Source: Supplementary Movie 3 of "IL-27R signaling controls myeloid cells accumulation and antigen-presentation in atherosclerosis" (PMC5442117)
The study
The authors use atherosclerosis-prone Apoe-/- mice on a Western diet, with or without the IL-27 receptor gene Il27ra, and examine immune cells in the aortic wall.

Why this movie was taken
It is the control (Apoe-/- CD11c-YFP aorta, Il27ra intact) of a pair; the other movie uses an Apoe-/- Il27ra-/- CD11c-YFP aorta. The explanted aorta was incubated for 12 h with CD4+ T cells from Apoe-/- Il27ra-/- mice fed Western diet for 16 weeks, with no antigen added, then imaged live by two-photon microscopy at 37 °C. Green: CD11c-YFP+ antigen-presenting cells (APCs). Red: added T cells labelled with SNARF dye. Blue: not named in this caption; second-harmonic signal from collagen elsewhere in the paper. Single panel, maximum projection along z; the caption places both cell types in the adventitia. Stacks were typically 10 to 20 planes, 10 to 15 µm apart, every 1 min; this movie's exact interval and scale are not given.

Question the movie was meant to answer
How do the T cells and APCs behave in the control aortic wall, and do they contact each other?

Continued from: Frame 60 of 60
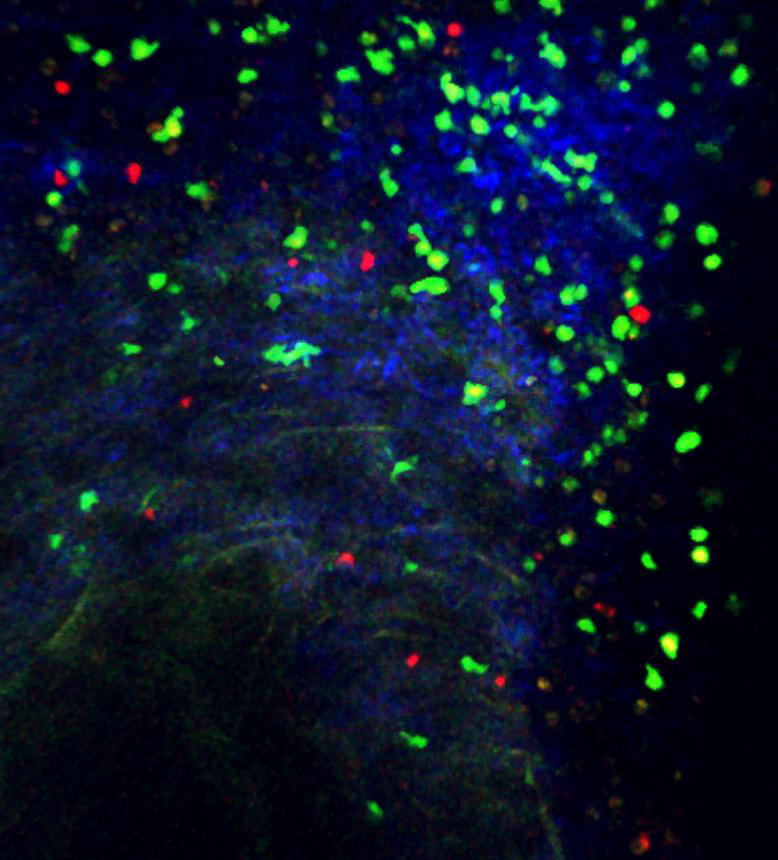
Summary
The aortic adventitia houses CD11c-YFP+ APCs that can display wall-derived antigen, and some SNARF-labelled T cells sample them by crawling while the APCs move and reshape. Times are frame numbers; at the typical 1 min per stack, the movie would last about an hour. Frame 8 exactly repeats frame 1 and is left out. At frame 1, about 110 APCs greatly outnumbered about a dozen T cells, with one clear candidate contact at the outer cluster. By frames 7-17, brief passes and lingering pairs coexisted, and some T cells became almost fully superimposed on APCs. By frame 25 the outer-cluster T cell had slid out intact, which argued against engulfment, and a T cell deep in the wall bent around a small APC. Through frames 33-40 several pairs dissolved, some because the APC left. By frame 48 the outer-cluster T cell strongly overlapped an APC, and by frame 60 it had slid outward while staying nearby. Between frames 48 and 55 another T cell and APC migrated while overlapping. About four T cells hardly moved throughout, one of them far from any APC. The wall therefore showed continuing surveillance rather than widespread arrest.

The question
Partly answered. In this control wall, T cells ranged from crawling to nearly stationary, while many APCs kept their places and others migrated or extended and withdrew arms. Apparent contacts clearly occurred: the outer-cluster T cell lay against an APC in nearly every frame while repositioning (strong overlap at 17 and 48), a T cell curved around an APC (25), and a T cell stayed beside an APC stretched along the matrix (about 16-53), then touched a short YFP+ piece. The long-lasting pair (1-60) showed proximity, with a narrow gap that closed only at times. Separations by frames 25, 33 and 40 show that many contacts were temporary. Stillness is not proof of recognition, since T cells without APC neighbours were equally still. Maximum projection and 10-15 µm plane spacing cannot prove membrane contact, and the unknown interval and scale prevent speeds or durations. Antigen recognition was not measured, and the receptor's effect requires the paired movie.

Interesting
1. APC shape varies with location: most outer APCs are compact, whereas several inner, collagen-rich ones become elongated or branched and retract (frames 25, 48, 60). Median length-to-width ratio was about 1.5-2.0 inside and 1.3-1.5 outside, from only 6-12 inner cells. Matrix may guide their probing, or these may be different cell subsets. Pattern fairly sure, cause unsure. Test with 3D tracking against fibre orientation, subset markers and integrin or actomyosin inhibition.

2. Two T cells repeatedly separate (frames 7, 24, 40) and rejoin (frames 9-19, 26-31, 55-60). They may adhere to each other, share a confined niche or be attracted to the same APCs. Proximity is fairly sure, direct contact unsure. Test with finer z-sampling, comparison with randomised tracks and LFA-1 blockade.

3. Some APCs, about one in six, carry SNARF-channel signal without an obvious T cell attached (frames 1, 48, 60). They could contain T-cell debris or autofluorescent lipid, or the signal could be spectral bleed-through. Uptake is speculative. Test with aortas lacking added T cells, single-label controls, and sectioning or flow cytometry for ingested T-cell material.

